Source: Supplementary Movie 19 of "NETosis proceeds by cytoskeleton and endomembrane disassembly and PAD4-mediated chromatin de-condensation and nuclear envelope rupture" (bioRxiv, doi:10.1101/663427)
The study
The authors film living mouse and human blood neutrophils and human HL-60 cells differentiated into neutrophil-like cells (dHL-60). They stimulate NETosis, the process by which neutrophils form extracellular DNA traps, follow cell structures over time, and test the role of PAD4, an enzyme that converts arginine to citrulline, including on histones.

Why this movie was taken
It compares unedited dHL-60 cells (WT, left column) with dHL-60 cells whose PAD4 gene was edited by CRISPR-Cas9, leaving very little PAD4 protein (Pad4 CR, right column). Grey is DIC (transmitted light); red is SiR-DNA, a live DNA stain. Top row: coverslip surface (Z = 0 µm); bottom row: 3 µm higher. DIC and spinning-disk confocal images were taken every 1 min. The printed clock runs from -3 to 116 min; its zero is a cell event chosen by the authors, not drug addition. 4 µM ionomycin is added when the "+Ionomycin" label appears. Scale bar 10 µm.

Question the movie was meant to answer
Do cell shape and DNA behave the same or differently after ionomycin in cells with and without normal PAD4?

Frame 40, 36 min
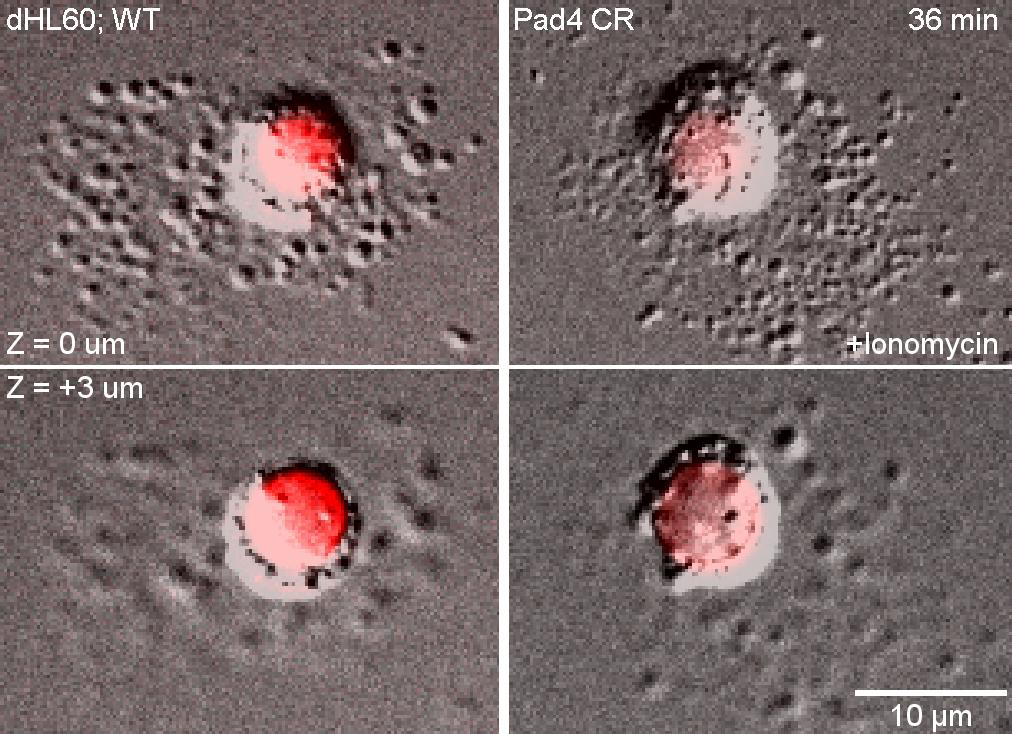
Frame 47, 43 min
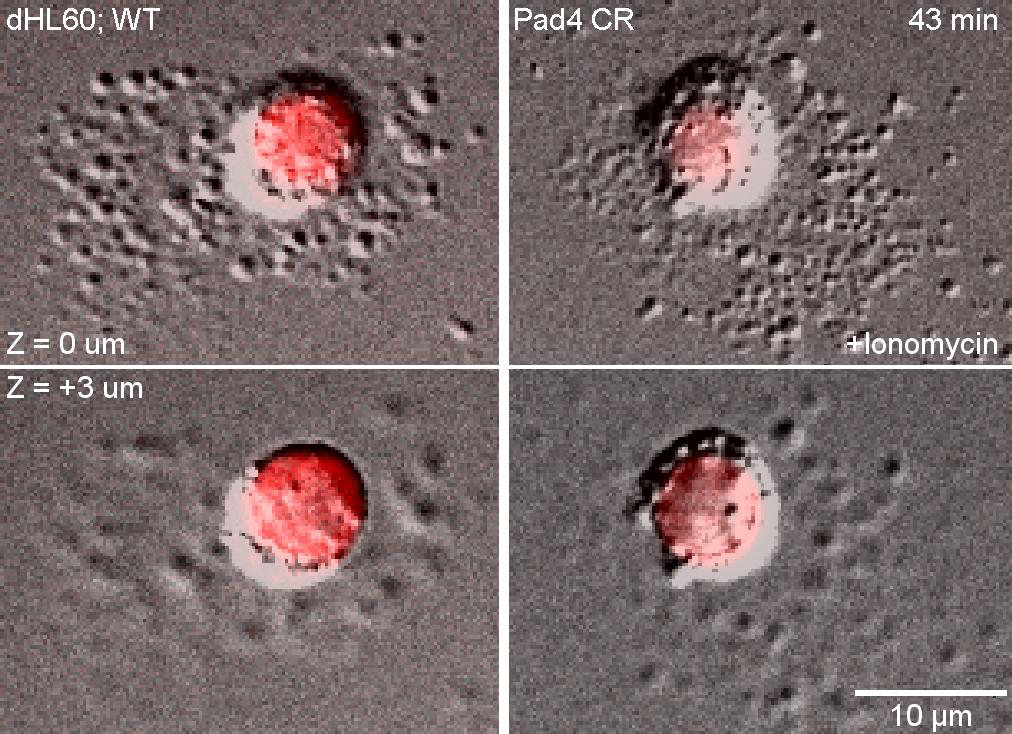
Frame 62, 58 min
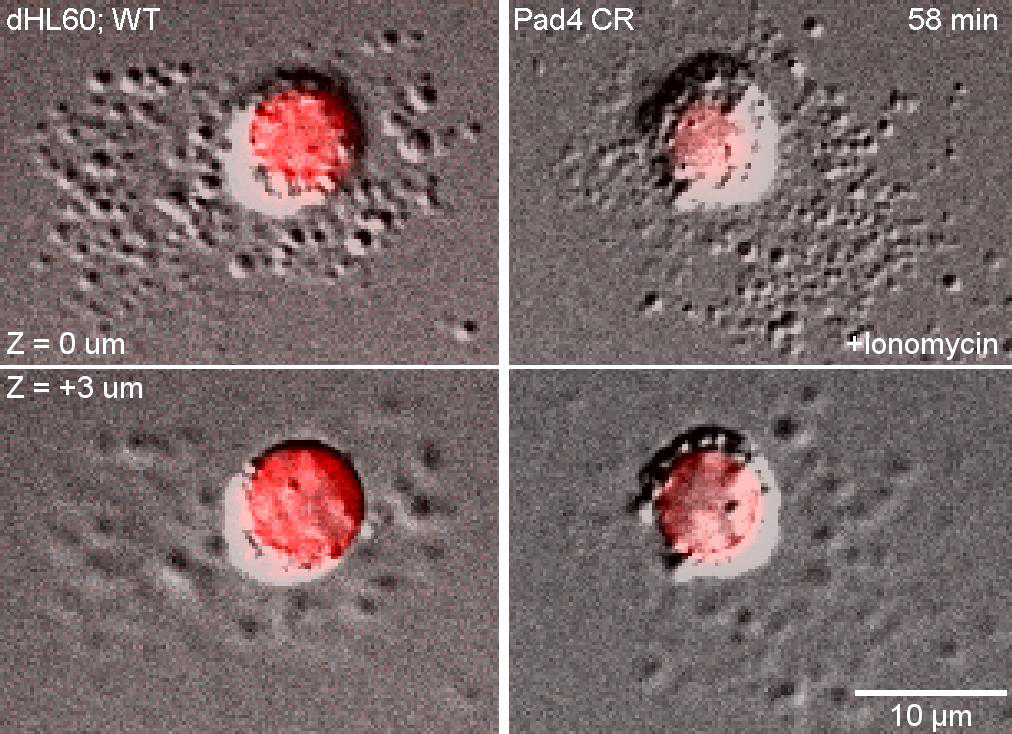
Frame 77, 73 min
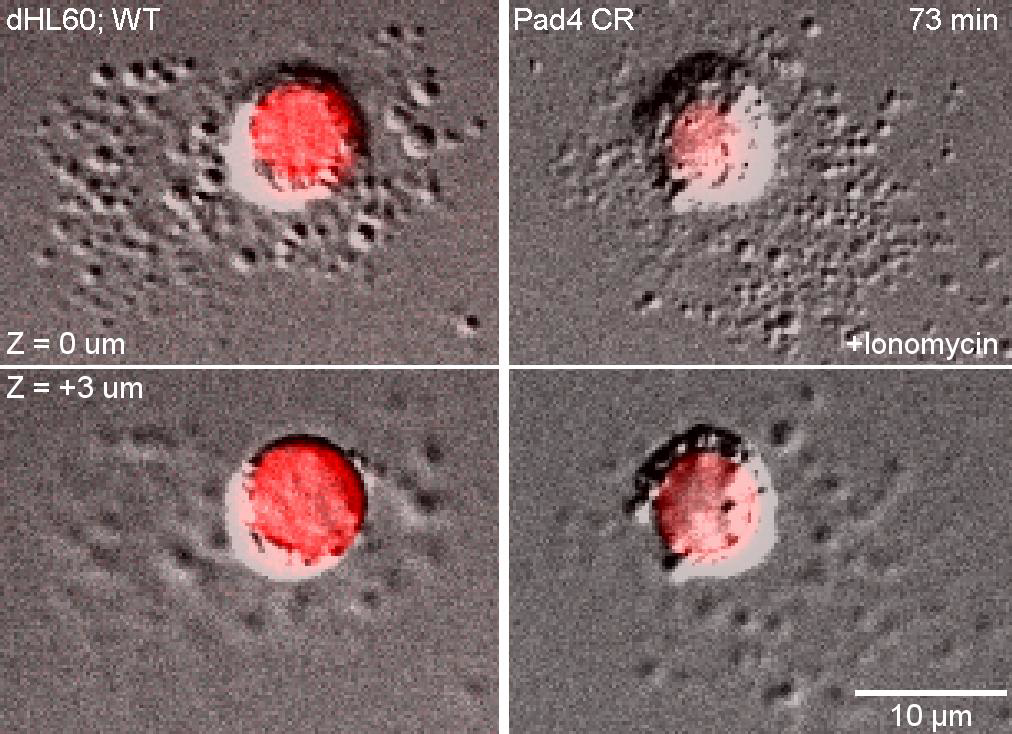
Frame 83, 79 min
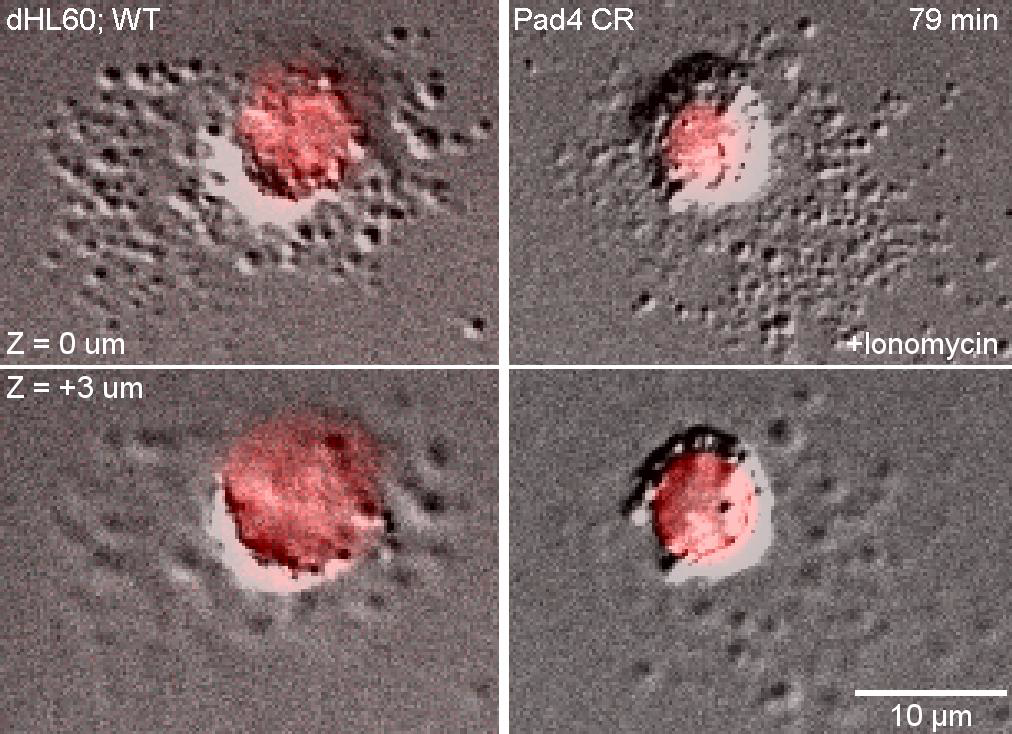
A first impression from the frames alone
Expanded WT chromatin stays confined for about 35 min, then is released in one step on one side. Seen: SiR-DNA widens abruptly by 42 min, keeps a smooth round border for about 35 min, then widens and dims within about a minute at 77 min with one diffuse edge. Established: in other neutrophils the plasma membrane can hold back expanded chromatin. Inference: intracellular expansion and extracellular release are separate threshold events with separate barriers. The long plateau followed by a sudden step suggests that the second barrier weakens slowly or fails at a local defect, rather than tearing as soon as chromatin decondenses.

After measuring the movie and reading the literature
Freed DNA waits inside before cell bursts
In one dying neutrophil-like cell the DNA breaks out of the nucleus at about 41-42 minutes, slowly fills more of the cell for about 35 minutes, and then spreads beyond its border within one minute, which matches the sequence the authors themselves report.

First, what is untested: this cell carries no membrane, lamin or dye reporter, so the cause of each step and any slow weakening of a barrier cannot be tested here. The events are seen in 1 of 1 unedited cell and 0 of 1 PAD4-edited cell.

NETosis must get DNA past the nuclear envelope with its lamina, and past the plasma membrane. At the higher plane, SiR-DNA area goes from 39 to 54 um2 between frames 44 and 46 (40-42 min), stays inside a sharp border until frame 80 (76 min), then jumps to 92 um2 and dims by over a third in one frame. DIC changes at the same moments. The PAD4-edited cell, measured the same way, stays near 44 um2.

Several measurements cut against the reader's wording. The wait is not static: DNA area grows by 17% while the cell outline does not (71% to 83% of it). The escaping edge is most diffuse at the upper side and leaves a crescent at lower left, but DNA widens in all eight sectors, and spreading continues for minutes. At frame 28 (24 min) DIC contrast drops and the outline shrinks, resembling the authors' plasma membrane permeabilization; a drifting neighbour confounds this.

Elsewhere, step-hold-release is clear in 2 of 4 opened movies showing DNA. In Movie 1 the DNA area doubles in one frame at 55 min and is contained, but release is gradual. In Movie 13 the membrane marker encloses spread DNA until a one-sided hole opens at 37.5 min, yet DNA and cell area shrink slightly during the hold, opposite to the growth here. Movie 2 is ambiguous. In Movie 11, one of two jasplakinolide cells releases DNA at an actin gap.

The sequence is in the paper. Figure 7A shows evidently this cell, boxed at 43 min (release to cytosol) and 86 min (extracellular). Figures 1H and 7G time the events separately; Figure 2 ties the first to lamin and envelope rupture. Figure 4 shows permeability rising in stages before a large hole, and Figure 3H shows that stabilising actin reduces only the last step. Neubert 2018 had described chromatin held at the membrane for a mean of about 34 min and rupture under swelling pressure.

So two barriers failing separately is supported, but not new. Rising pressure, falling strength, or active lysis could each give this trace. What is left as new is slow filling inside a fixed outline in one cell, with Movie 13 against it. Low interest.

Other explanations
1. Chromatin keeps filling or pressing until a membrane of constant strength fails. For: DNA area rises 17% within a fixed outline; Neubert 2018 reports swelling pressure and a rupture delay related to cell size. Against: in Movie 13 DNA and CAAX areas fall slightly during the hold (24004 to 22025 and 29847 to 27431 px, 25.5-36 min); height was not measured. About 40%; it can act together with weakening. 
2. Slow weakening alone (cortex loss, pores). For: staged dye and dextran entry in Fig. 4. Against: actin disassembles before vesicle shedding, mean -1.7 min, so early actin loss alone cannot set a 35 min delay. About 25% as sole cause. 
3. Osmotic swelling and lysis. Against: outline does not grow before rupture. Height unknown. About 10%. 
4. Triggered active lysis, e.g. NINJ1 or gasdermin: untested; about 15%. 
5. Focus, bleaching or display artefact. Against: both planes and DIC change together, the neighbouring panel does not. About 2%. 
Separating 1-4 needs a membrane/force reporter or perturbation in many cells; it cannot be run on these files.

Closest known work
Nearest: the source preprint 10.1101/663427 (opened): same cell type, stimulus and two-step sequence. Nearest other paper opened: PMC6138659 (Neubert 2018, passages): in human neutrophils chromatin expands within minutes to the membrane barrier (t2 = 82 min), is held, and is released at t3 = 116 min after PMA, a mean hold of about 34 min; also seen with LPS and calcium ionophore; measures swelling pressure and softening and predicts rupture side. Differs: primary neutrophils, mainly PMA. PMC7132277 (journal version; tried, not in the open collection). PMC13558649 (NINJ1 and NET release; not opened, abstract opening only). Left as new: only the slow filling inside a fixed outline, in one cell.

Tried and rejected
A flat plateau was rejected: DNA area rises 17%. Growth of the outline before rupture was not found in projection. Drift, focus, bleaching and display artefact were rejected using the second plane, DIC and the Pad4 CR panel. A fully sealed membrane before 42 min was rejected as unsafe: DIC drops at frame 28, resembling the paper's permeabilization criterion, though a passing cell confounds it. The first Movie 13 measurement failed on array size and was redone; frames 14 and 20-25 are partly contaminated by a bright neighbour. Movie 3 (the refractive-index drop) was not opened: the folder named other2 holds Movie 2... see checks for the folder numbering, in which file02-file15 are read by their burned-in labels.

